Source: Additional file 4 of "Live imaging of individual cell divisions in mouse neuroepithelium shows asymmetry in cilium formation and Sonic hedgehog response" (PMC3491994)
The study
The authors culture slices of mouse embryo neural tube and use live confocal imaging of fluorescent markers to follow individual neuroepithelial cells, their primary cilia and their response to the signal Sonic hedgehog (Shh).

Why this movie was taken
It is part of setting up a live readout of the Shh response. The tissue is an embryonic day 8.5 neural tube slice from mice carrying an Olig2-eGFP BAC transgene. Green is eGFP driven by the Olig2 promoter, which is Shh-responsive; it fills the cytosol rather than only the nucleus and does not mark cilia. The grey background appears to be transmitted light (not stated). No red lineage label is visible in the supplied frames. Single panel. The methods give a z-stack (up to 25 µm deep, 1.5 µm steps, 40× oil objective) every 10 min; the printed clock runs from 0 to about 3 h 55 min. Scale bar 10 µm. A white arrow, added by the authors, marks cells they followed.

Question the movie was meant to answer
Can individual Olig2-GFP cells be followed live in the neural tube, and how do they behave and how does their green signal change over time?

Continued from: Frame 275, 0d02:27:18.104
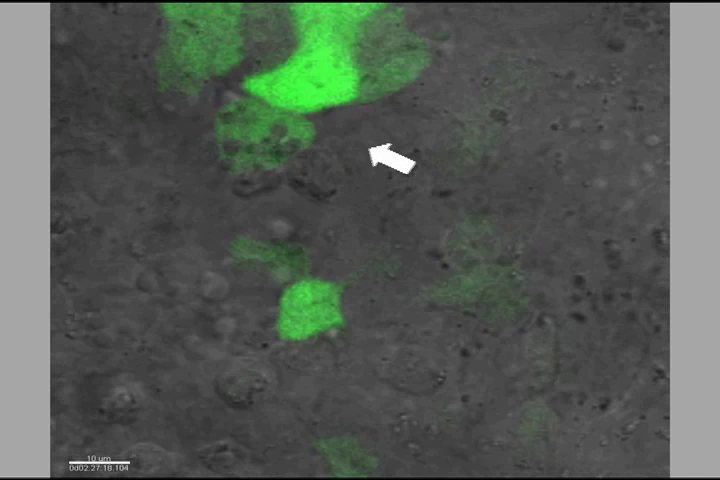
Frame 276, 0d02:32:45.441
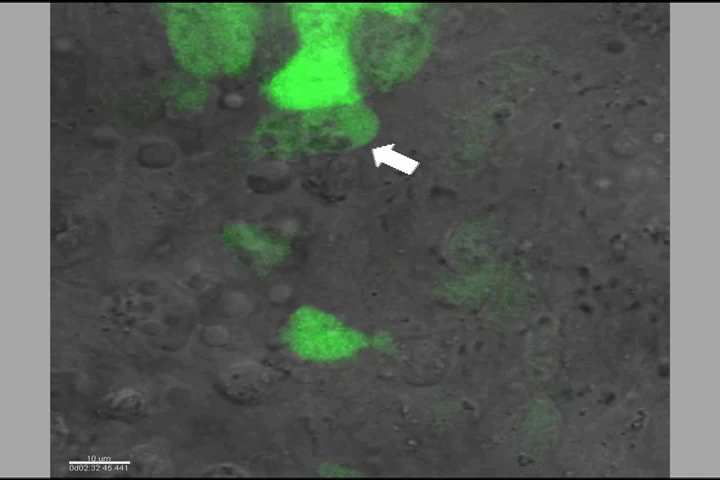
The hole-riddled cell keeps gliding beneath the bright progenitor, another 8–9 µm in one time step, while the progenitor's end stays almost in place and merely draws in its pointed flank. With the dim cluster shifting only 1–2 µm, this weakens my suggestion that the progenitor drags it and favours active crawling, perhaps using the progenitor's surface. The cell also looks polarised: it stretches from about 17 to 20 µm, its forward end becomes smooth and hole-free, and the holes lie toward the middle and ragged rear. Actomyosin-driven cytoplasmic flow into the front could do this. Such organised movement argues against imminent death, although the holes' contents remain unknown.

The brighter lower cell moves about 4 µm away from its dimmer neighbour, opening a gap in this plane, and tapers toward a small eGFP-positive bead. The bead may be a process tip or overlapping material; without chromosomes or a furrow, division is unsupported. Reporter differences persist, so altered Olig2 promoter output is not evident.

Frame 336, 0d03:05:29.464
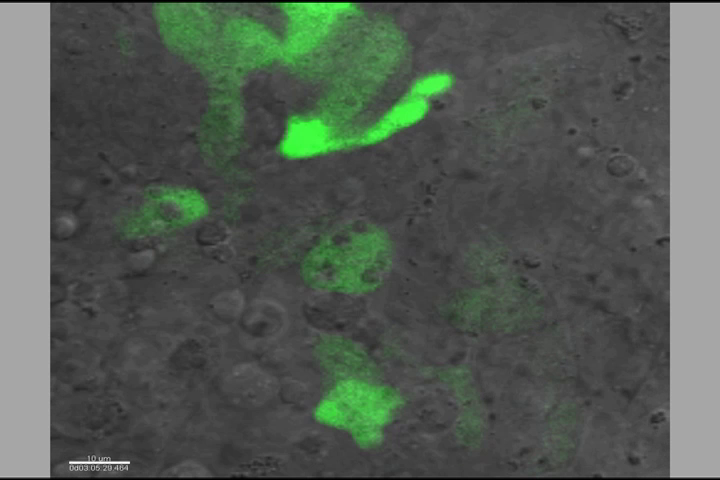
The hole-riddled cell leaves the bright progenitor, which weakens the idea that it needs the progenitor's surface to move. It swings to the progenitor's corner, jumps about 12 µm away between 2 h 43 and 2 h 49 min, then slows and rounds up to about 15 µm across. Its holey side faces forward as it leaves and the holes later scatter, so I was wrong to treat the smooth end as a fixed front. A second holey cell enters from the side and moves about 10 µm, so vacuoles are not unique to one cell. Engulfed material or culture stress could explain them.

The progenitor keeps its flask until 2 h 54 min. It then becomes a crescent around the dimmer neighbour and finally a beaded strand about 30 µm long, apparently separate from its stalk in this plane. The neighbour probably displaces or is wrapped by it, though a depth change could exaggerate this and severing remains possible. The other upper cell gradually extends a broad process.

Below, the two cells touch again yet keep different eGFP levels. Altered Olig2 promoter output is not evident.

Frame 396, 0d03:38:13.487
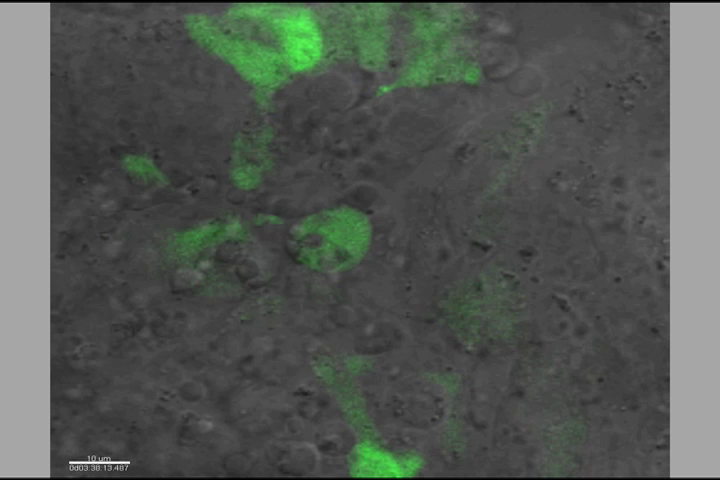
The beaded strand, which I took as the bright progenitor's end, balls up and breaks apart. By 3 h 16 min it has become two compact, intensely eGFP-positive bodies about 6–7 µm wide. They gather into one lobed mass, and by 3 h 33 min small separate pieces remain, then only tiny beads near the dimmer neighbour. Cell death with debris clearance would fit, as would a shed process breaking up, although some pieces may have left the plane. The loss of bright eGFP is therefore not evidence that Olig2 promoter output fell.

The hole-riddled cell, by contrast, stays whole and almost stationary, about 13–15 µm across, while its holes regroup on one side. It briefly shows a faint projection, so vacuoles alone did not predict fragmentation here.

Below, the brighter cell forms rounded lobes until 3 h 22 min, then smooths and moves about 9 µm away. Reversible actomyosin-driven blebbing could explain this better than death. Its dimmer partner narrows into a 3–4 µm stalk, probably stretched by continuing contact, and the two keep different reporter levels.

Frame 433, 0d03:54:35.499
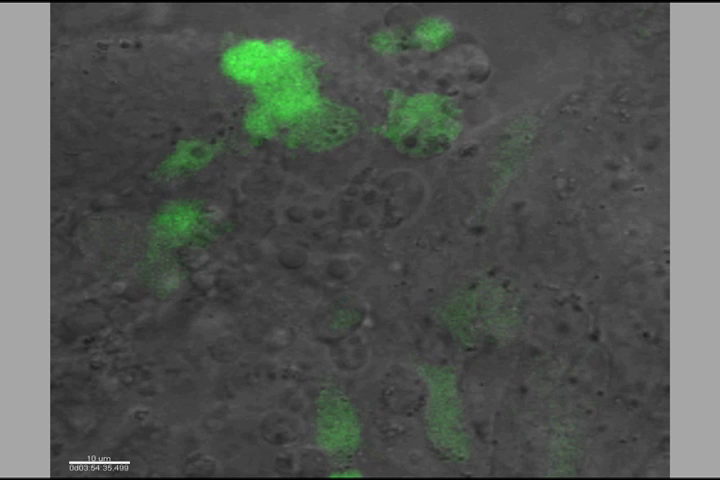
The hole-riddled cell appears to resume crawling. It lengthens slightly by 3 h 49 min, with its smooth end toward the upper cells and its holes at the rear. By 3 h 54 min its old place is empty of eGFP and a similar cell lies about 18 µm away in that direction, with holes still trailing. The dim cluster barely shifts, so this is not drift, but with no intermediate seen the identity is probable rather than certain.

The bright upper cells spread, then compact into an intensely eGFP-positive mass with rounded lobes; blebbing or early death would fit. A dimmer attached lobe is now holey, and the broad process beside it is reduced to small pieces, through breakup or loss from this plane. Culture stress is therefore a growing concern.

Below, the dimmer partner thins further, then shortens into a separate 7 by 11 µm oval as the brighter cell leaves view, consistent with recoil after stretching. The upper mass dims slightly as it spreads and regains its signal as it compacts, ending within about a tenth of the interval's starting level, so altered Olig2 promoter output is not shown.

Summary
Neural tube progenitors receive Shh through primary cilia, and intermediate signalling switches on Olig2. Here cytosolic eGFP reports accumulated Olig2 promoter output and fills each cell, revealing its shape. From the start, a few strongly labelled cells neighbour a dim cluster. By 16–27 min the strong group resolves into separate cells, and between 27 and 33 min a rounded one probably divides into two bodies of similar size and eGFP level. The brightest cell joins a spindle at least 55 µm long by 1 h. A lasting eGFP step within this spindle from 1 h 27 min suggests two cells end to end; the brighter upper one looks compact at 1 h 33 min and is flask-shaped from 2 h 16 min until about 2 h 54 min. Nuclear movement and cytoplasmic flow could drive these shape changes, but depth shifts and overlap exaggerate them. From 2 h 16 min, a hole-riddled cell rounds up, crawls beneath the bright one, then leaves it. Between 3 h 05 and 3 h 38 min, the strand I took as the bright cell's end becomes compact bodies and beads, fitting death or a shed process. By 3 h 54 min, remaining upper cells are lobed or holey, so culture stress is likely. The dim cluster stays weak.

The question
The movie answers it partly. Individual Olig2-eGFP cells can be followed over short intervals: neighbours separate at 16–27 min, one probably divides by 33 min, and the flask-shaped and hole-riddled cells are traceable from 2 h 16 to 2 h 54 min. They change shape, extend and lose visible processes, touch and move, usually up to 8–9 µm per time step. Identity becomes uncertain soon after the probable division, within the spindle from about 1 h 10 min, around 2 h 05 min and after 3 h 49 min, when cells overlap, jump or leave view. The green signal does change: two strong cells gain about half over the first 27 min and the brightest body roughly doubles from its starting level by 1 h 33 min, while the dim cluster hardly changes. New reporter may contribute, but changing depth, position and overlap could produce the same rise, and the brightest cell nears the display limit from about 1 h 38 min. Later loss accompanies breakup or depth change. The movie therefore does not establish Olig2 promoter activity rising or falling. Cilia and Shh signalling itself are not visible.

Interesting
1. A rounded cell about 13 µm across is replaced within one time step by two bodies about 10 and 9 µm across with nearly equal eGFP. I am fairly confident this is a division, though chromosomes are unlabelled and the daughters are soon lost. A nuclear marker with a destabilised Olig2 reporter would test it and show whether daughters later diverge.

2. A cell carrying persistent 2–3 µm eGFP-free holes crawls from 2 h 21 to 2 h 49 min. It could be a stressed progenitor or one that engulfs debris. I am fairly confident of the movement, not of its identity or the holes' contents. Lysosome and membrane dyes, Sox2 and macrophage markers, and caspase reporters would test this.

3. Strongly labelled cells rearrange and some break up, whereas weaker, elongated cells stay nearly in place from 2 h 10 min to the end. Position near damaged tissue, reporter-linked phototoxicity or differentiation could explain this. I have low confidence in any cause. Comparing light doses and distance from the cut edge, with caspase and N-cadherin staining, would help.

4. Touching cells keep different eGFP levels: the lower pair differs about threefold from 2 h 10 to 3 h 33 min, with each level nearly constant. This argues strongly against open cytoplasmic bridges, but only weakly for different Shh exposure. Photobleaching one cell would test bridges; a destabilised Olig2 reporter combined with Gli readouts and lineage labelling would test signalling or inherited differences.

